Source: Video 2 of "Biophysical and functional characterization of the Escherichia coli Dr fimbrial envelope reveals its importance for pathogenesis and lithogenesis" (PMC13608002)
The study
The authors examine how Dr fimbriae, thin protein fibres on the surface of some uropathogenic E. coli, affect the physical properties of the cell surface and its contacts with other surfaces. They compare laboratory strain AAEC191A, which lacks type 1 fimbriae, carrying either a Dr fimbriae plasmid (Dr+) or the control plasmid (Dr−).

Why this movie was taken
It is part of the tests of adhesion to non-living surfaces. Bacteria in PBS (Fig 6 gives pH 7.0) on glass lie under a coverslip in a liquid layer about 10 µm thick. Water evaporates at the coverslip edge at 25 °C, so the liquid edge (meniscus) recedes across the glass. Phase contrast, no fluorescent marker. Left: Dr+; right: Dr−. Labels: a, air; m, meniscus; b, bacteria (in Fig 6, the liquid-filled region ahead of the meniscus). Recorded for 1 min at 5 frames per second; no clock is printed, and playback timing is uncertain. The right panel is blank black in the last frame. Scale bar 50 µm.

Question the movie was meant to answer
What happens to Dr+ and Dr− bacteria on glass, and to the meniscus, as it passes over them?

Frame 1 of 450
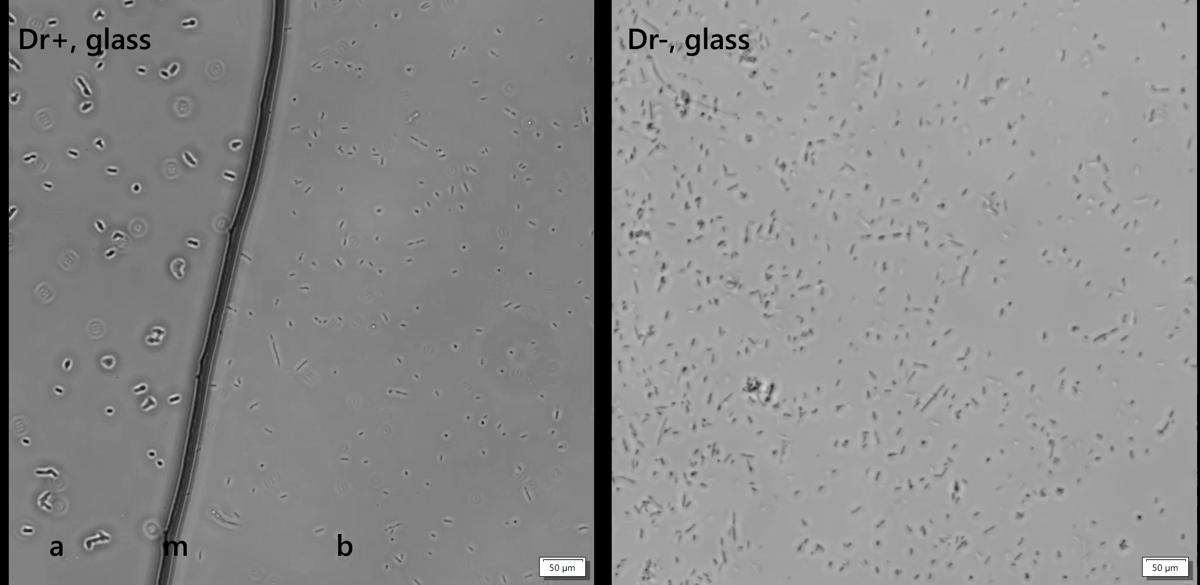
Two E. coli populations rest on glass in a thin film of PBS, and evaporation is about to test how firmly each one holds. Both derive from a strain without type 1 fimbriae, so Dr fimbriae are the intended difference at the surface. In other work, these fibres bind host receptors such as CD55; plain glass offers no such receptor, so any attachment here must be non-specific, through electrostatic, hydrophobic or van der Waals contacts. As the air-liquid interface crosses a cell, surface tension pulls on it far harder than gentle flow would. A weakly held cell should be swept along, while a firmly held one should stay and may briefly snag the liquid edge.

In the Dr+ sample, the meniscus already lies across the field, and rods sit singly or in small clusters on its air side, so some cells have probably withstood its passage. Their strong halos fit a larger refractive-index step in air, perhaps with trapped liquid around them; the faint ringed objects may be cells on the coverslip, out of focus. Small kinks in the meniscus hint at local pinning. The Dr− cells are all still submerged, with no meniscus in view, so their attachment is untested. They are also more crowded, so raw counts cannot be compared directly.

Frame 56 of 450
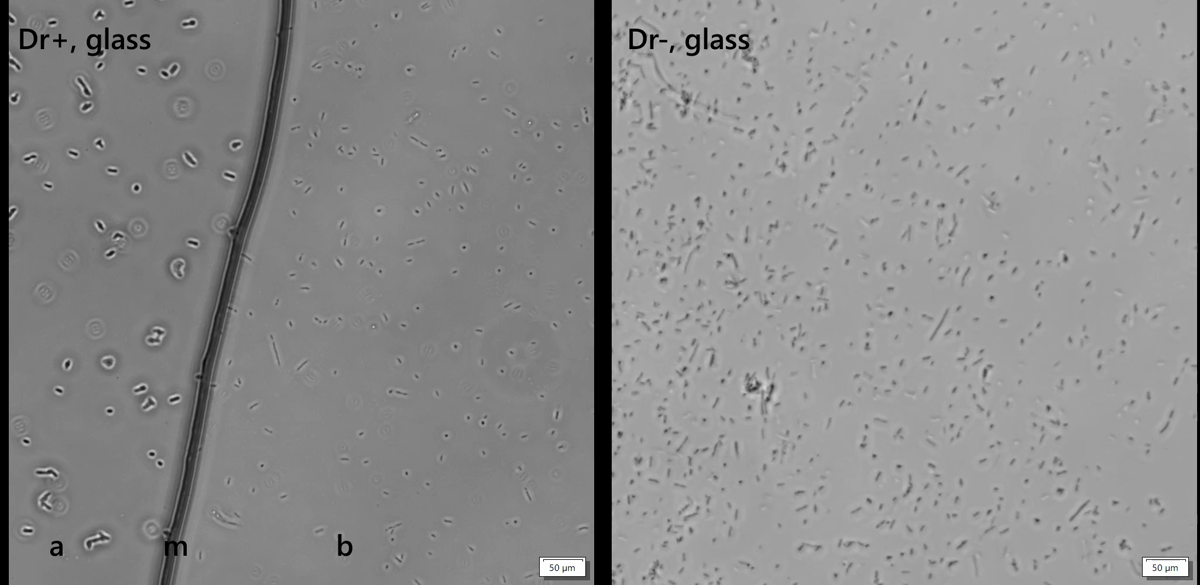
Most Dr− cells are not holding onto the glass: they drift through the liquid before any meniscus reaches them, so my earlier description of both populations as resting on glass was wrong for Dr−. A pair of long rods travels steadily past stationary clumps, while many neighbours change position. Shared drift suggests evaporation-driven flow rather than swimming, with Brownian motion adding jitter. The clumps and a few other cells stay put, so some Dr− attachment does occur.

The submerged Dr+ cells keep their positions, and so do those in air. This fits multiple non-specific contacts between fimbriated cells and glass, although flow strength in the two samples may differ. The upper meniscus creeps into the liquid while the stretch below barely moves, sharpening a bend where a small object emerges on the air side. That object, probably an attached cell, may be pinning the contact line locally; uneven evaporation or glass wetting could contribute.

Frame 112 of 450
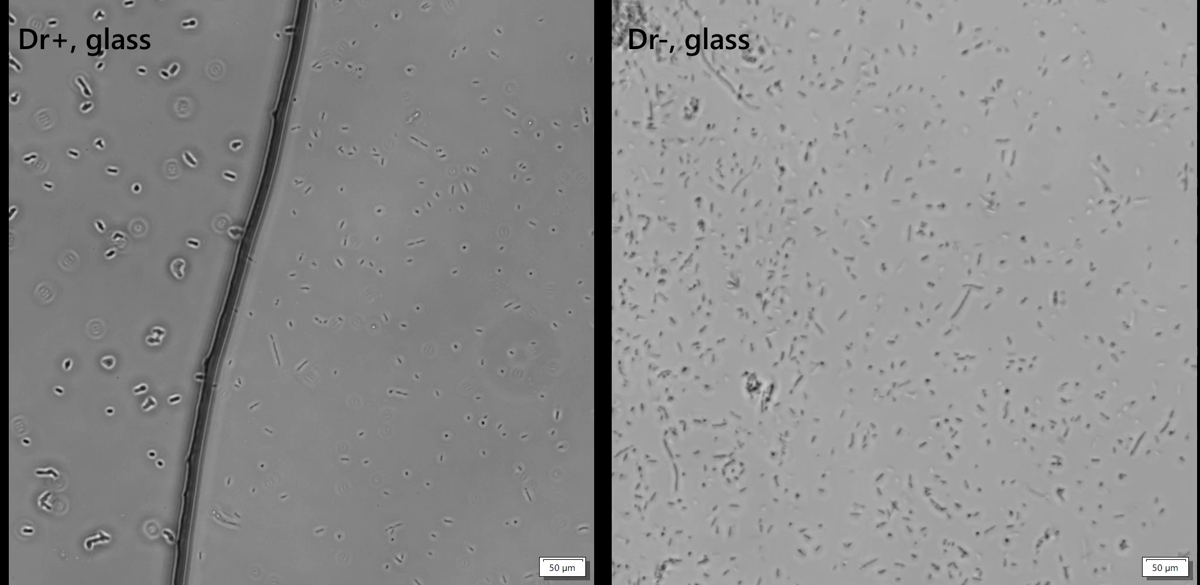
The Dr+ cells stay fixed while the meniscus works its way past them in small, uneven steps. Submerged rods and clusters keep their positions right up to the liquid edge, with no pile-up of swept cells in front of it. The lower meniscus, slow earlier, now advances too. A new kink forms on its upper stretch and stays put over the glass as the adjacent line moves on, while the object at the central bend is still only partly released. This strengthens the case for local pinning, probably by attached cells: liquid clings to each one until the stretched meniscus lets go. A patch of uneven glass could do the same.

Dr− cells remain mobile. The paired rods shift and then slow, while a long curved cell or chain drifts in, so the flow is probably weak and uneven. The large clump stays anchored. Cells are crowding into one corner, perhaps gathered ahead of an approaching meniscus, but none is visible yet.

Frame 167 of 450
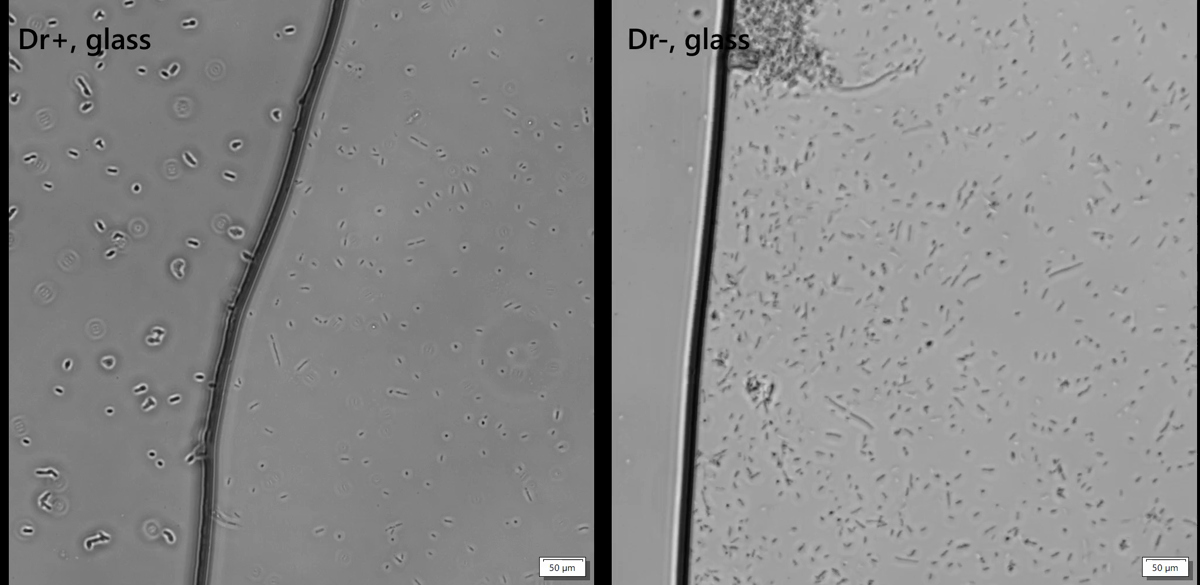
The meniscus has now reached the Dr− cells, and they give way to it: the smooth liquid edge sweeps across and leaves nearly bare glass, with only a few small specks behind. Surface tension at the interface probably overcomes their weak contacts, so cells stay in the liquid and move with it. The crowd I suspected of gathering ahead of a meniscus is a dense aggregate at the liquid edge that travels forward with it, pushing along a long filament. The paired rods drift the same way, so the liquid itself seems to be withdrawing. The anchored clump still holds, but the edge has not reached it.

The Dr+ meniscus covers less ground and remains jagged. The object at the central bend is now free on the air side in nearly its original place, and new kinks form where other objects emerge, supporting pinning by firmly attached cells. The slower advance may partly reflect this pinning, but evaporation or flow could differ between samples.

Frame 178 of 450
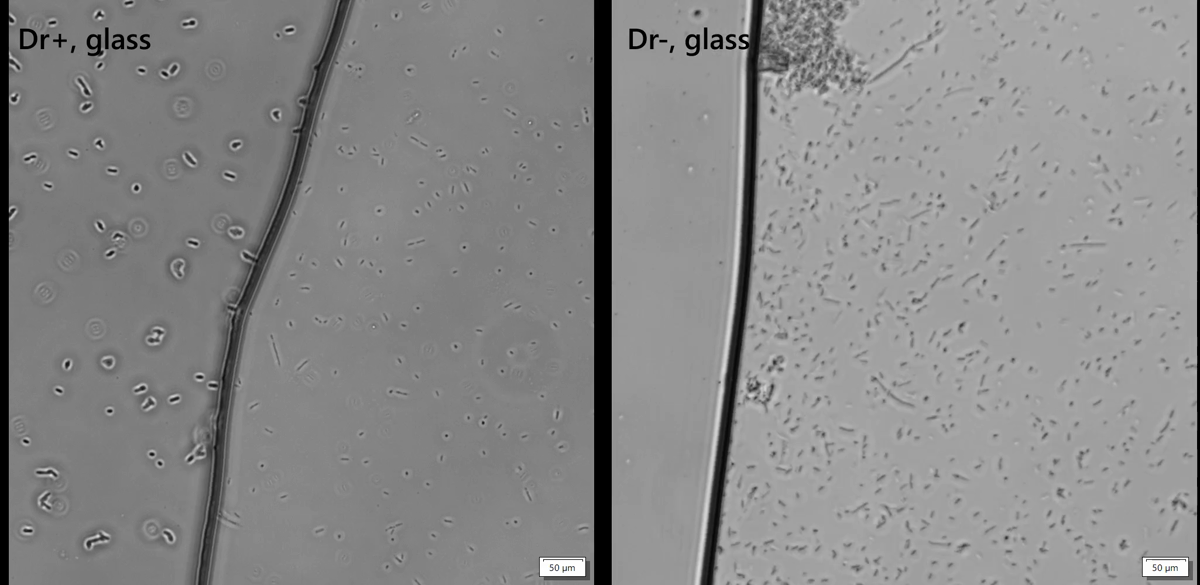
The Dr− cells are being carried along by the receding liquid, with the one anchored clump as the exception. The meniscus covers roughly 35–50 µm, and the large aggregate moves ahead of it almost step for step, its trailing filament swinging as it goes. The paired rods drift the same way well ahead of the edge, so bulk flow must move cells too, not just direct contact with the interface. A smaller cluster is pushed up to the anchored clump and slips along its side, so two groups of the same strain differ in grip. A brief notch in the edge smooths out, leaving only specks on the glass: probably a short-lived snag, perhaps on a cell or debris. The anchored clump is still submerged, so its real test is close.

The Dr+ meniscus advances only about 5–10 µm in most places. It sharpens its central bend as another object emerges there, while the neighbouring cells in air keep their positions. This again fits pinning by firmly held cells.

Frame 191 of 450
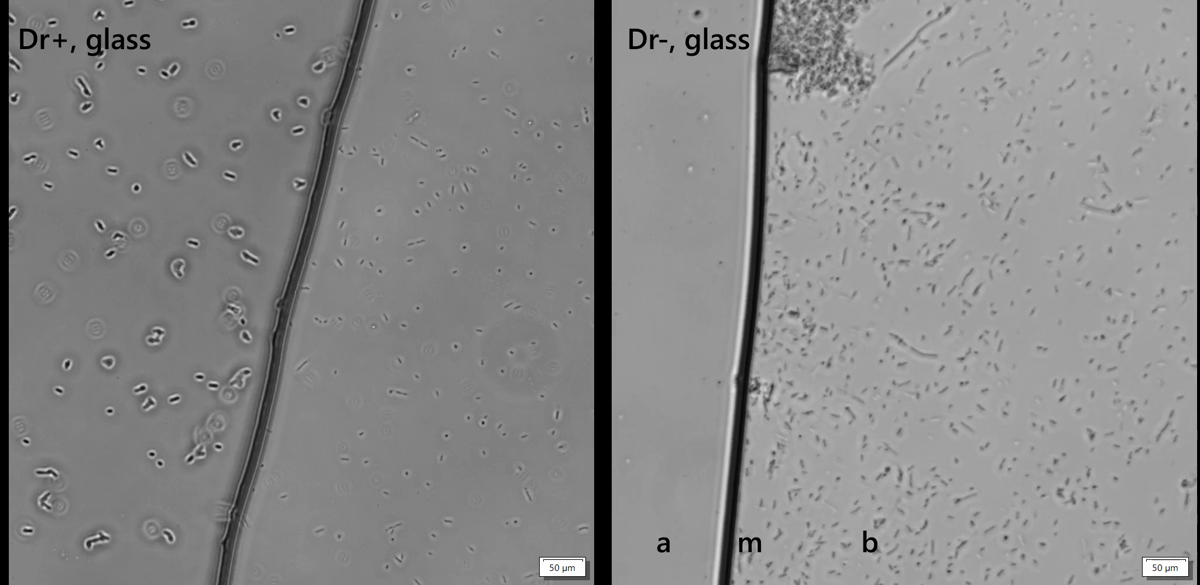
The Dr+ meniscus now breaks free of its central bend: it holds there briefly, slips forward quickly, then almost stalls again. This stick-slip motion fits a line held by firmly attached cells until the stretched liquid lets go. It straightens after covering roughly 50 µm at the bend, and several small clusters emerge in air, while cells already exposed keep their places. A long submerged rod stays put until the edge reaches it, and a fresh kink then forms at that spot, so the rod probably provides the next pin. The slow Dr+ advance I noted earlier is thus intermittent: here its bend moves farther than the Dr− edge.

The Dr− edge advances only about 13–22 µm, still smooth apart from a small notch beside the anchored clump, which holds its position and may be starting to pin the line. The aggregate and its filament move with the edge, while the paired rods drift partly parallel to it, so the liquid is also flowing sideways.

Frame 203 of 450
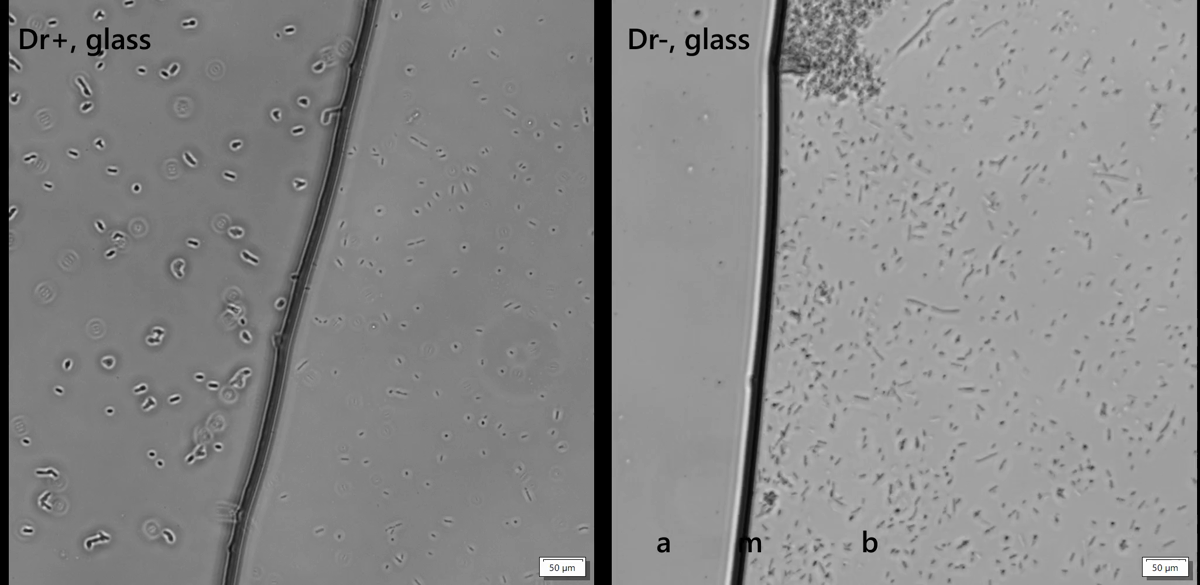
The anchored Dr− clump fails its test: as the meniscus presses up to it, it holds for a moment, then comes off the glass abruptly. It then slides more than 100 µm along the liquid edge, perhaps gathering a smaller group on the way, and leaves almost nothing visible behind. Its contacts were strong enough to resist drift but probably not the added pull of the interface. The paired rods and a nearby cluster drift obliquely the other way, so flow near the edge is uneven and may help carry the clump. The edge notch beside its former seat moves forward about 15 µm with the meniscus, so it is not yet fixed to one spot.

The Dr+ edge advances only about 5–15 µm, with no stretch running far ahead of the rest. Its lower kink persists, while above it a cell emerges and a curved rod or chain is left partly exposed, still touching the edge. Both remain close to where they were submerged, as firmly attached cells should.

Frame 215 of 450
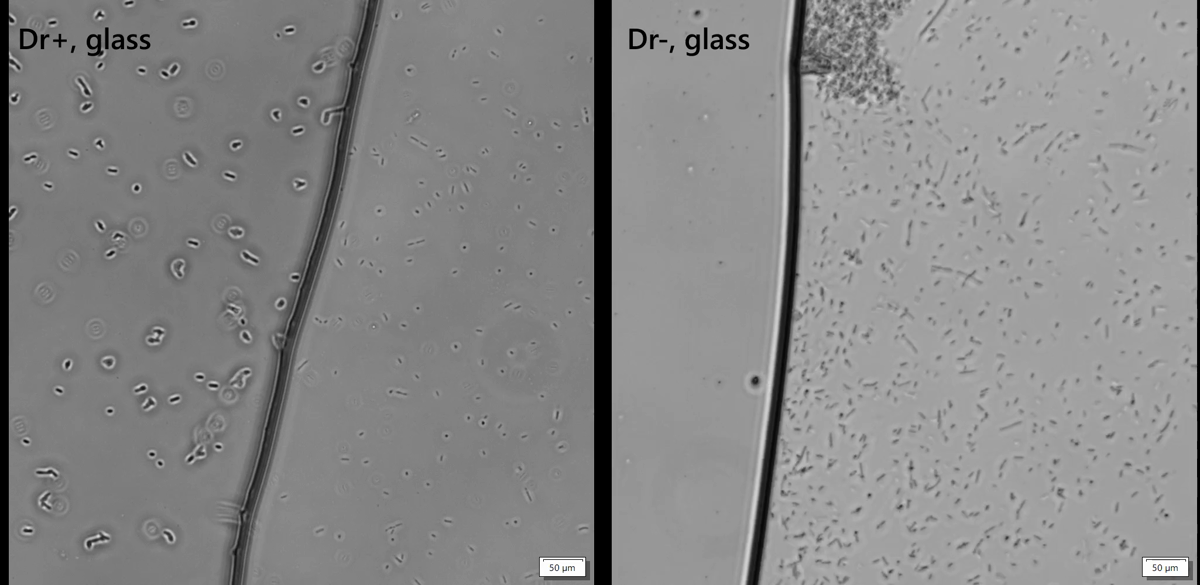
One small round object stays behind on the glass as the Dr− cells withdraw with the liquid, so loss is not complete. It appears where the edge was notched: the notch stops advancing, holds its place while the meniscus moves off about 20–30 µm, lets go, and leaves the object alone in air. It lies within about 10 µm of where the dislodged clump was anchored, so it may be a remnant of that clump, still stuck where the grip was strongest; debris or a trapped droplet could look the same. The clump itself slides on along the edge and out of view. The large aggregate keeps pace with the meniscus, while the paired rods drift obliquely toward it, confirming uneven flow. Another small clump keeps its place until the edge is right up against it, so its test is just beginning.

The Dr+ edge creeps only about 5–10 µm where it moves at all. It exposes one more cell in place but holds at its kinks and the curved rod, consistent with continued pinning by firmly attached cells.

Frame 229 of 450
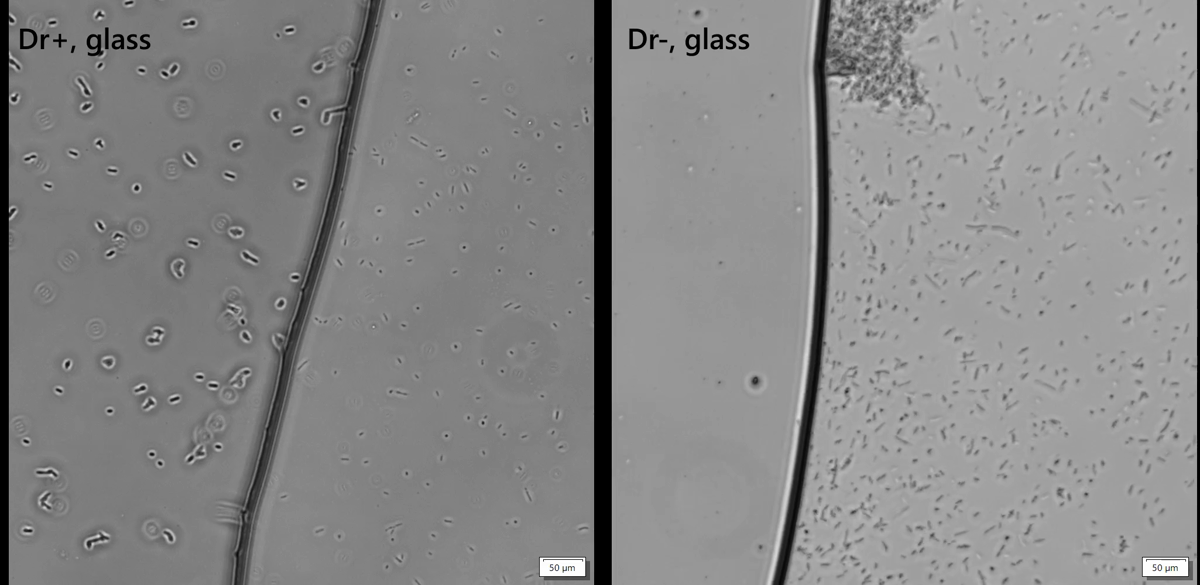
A second attached Dr− clump fails as the first did: it keeps its place until the interface touches it, then vanishes from that spot. Matching patches slide more than 100 µm along the liquid edge in the same direction as the earlier clump. Its grip resisted drift but probably not the pull of the passing edge. Other Dr− cells leave without any contact: while the meniscus covers roughly 30–45 µm, a loose zigzag cluster that was already adrift keeps moving obliquely ahead, and long rods take a similar path. A crossed group farther in hardly moves, so grip still varies among Dr− cells. The large aggregate stays against the advancing edge without sharing their sideways drift. The round object remains alone in air, joined by only a few tiny specks that could be debris, droplets or cells.

The Dr+ edge slips only a few micrometres between its kinks and exposes slightly more of the curved rod. The exposed and submerged cells hold their positions, so the line probably remains pinned by firm attachments.

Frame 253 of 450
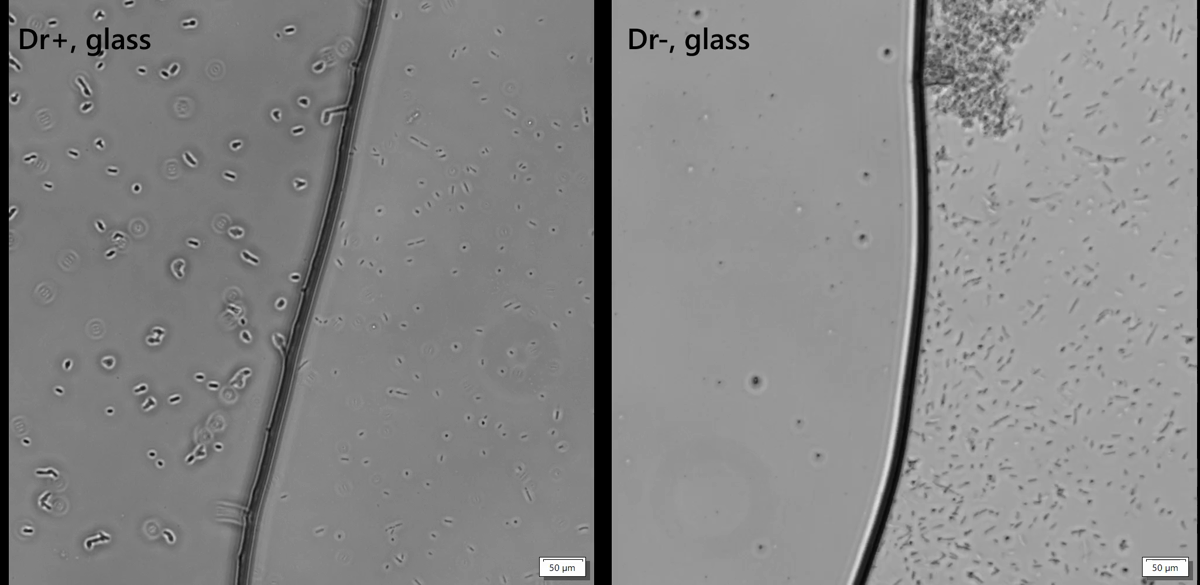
The Dr− cells retreat with the liquid in sudden surges, which suggests that bulk flow and the moving interface clear them together. The edge first creeps, then lunges, nearly stops and lunges again, gaining about 110–125 µm overall. The large aggregate keeps pace, and the paired rods speed up in step far ahead of the edge, so direct contact cannot explain their motion. A small zigzag cluster is also carried ahead of the edge. The crossed group, however, stays fixed as neighbours stream past, so it is probably attached and will soon meet the meniscus.

Clearance is still high but less complete than before: several new round objects remain scattered in air and keep their places. They could be attached cells, debris or residual droplets, and their brief exposure does not show which.

The Dr+ edge is almost motionless, with exposed and submerged cells in place and the curved rod still touching it. This fits a stick phase with several attached cells sharing the load, although weaker local evaporation could also slow the line.

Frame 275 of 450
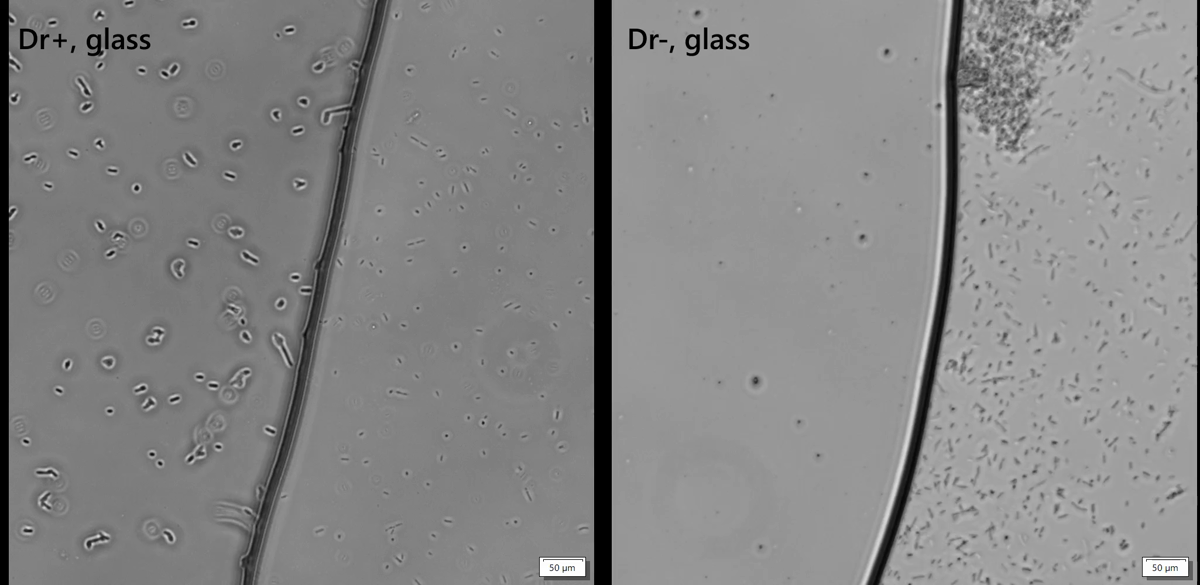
Circulating liquid is now carrying the Dr− cells. A small zigzag cluster runs about 270 µm along the meniscus, while a long curved filament farther out moves obliquely the opposite way. Such opposed paths fit a recirculating flow near the edge and argue against swimming. The edge lunges at first, then creeps, gaining roughly 20–40 µm, and the large aggregate follows it. The crossed group still holds its place in this flow, so it is probably attached; the interface has closed to within about 40 µm. One more small round object stays in air.

The Dr+ meniscus stays pinned for most of the interval, then its middle stretch slips suddenly by about 20 µm. The slip uncovers several rods, including a long cell or pair that had been touching the edge, all close to where they were held before. New kinks form along the advanced stretch, while the curved rod and lower kink still contact the line. Release is therefore local, as expected if separate attached cells pin different segments.

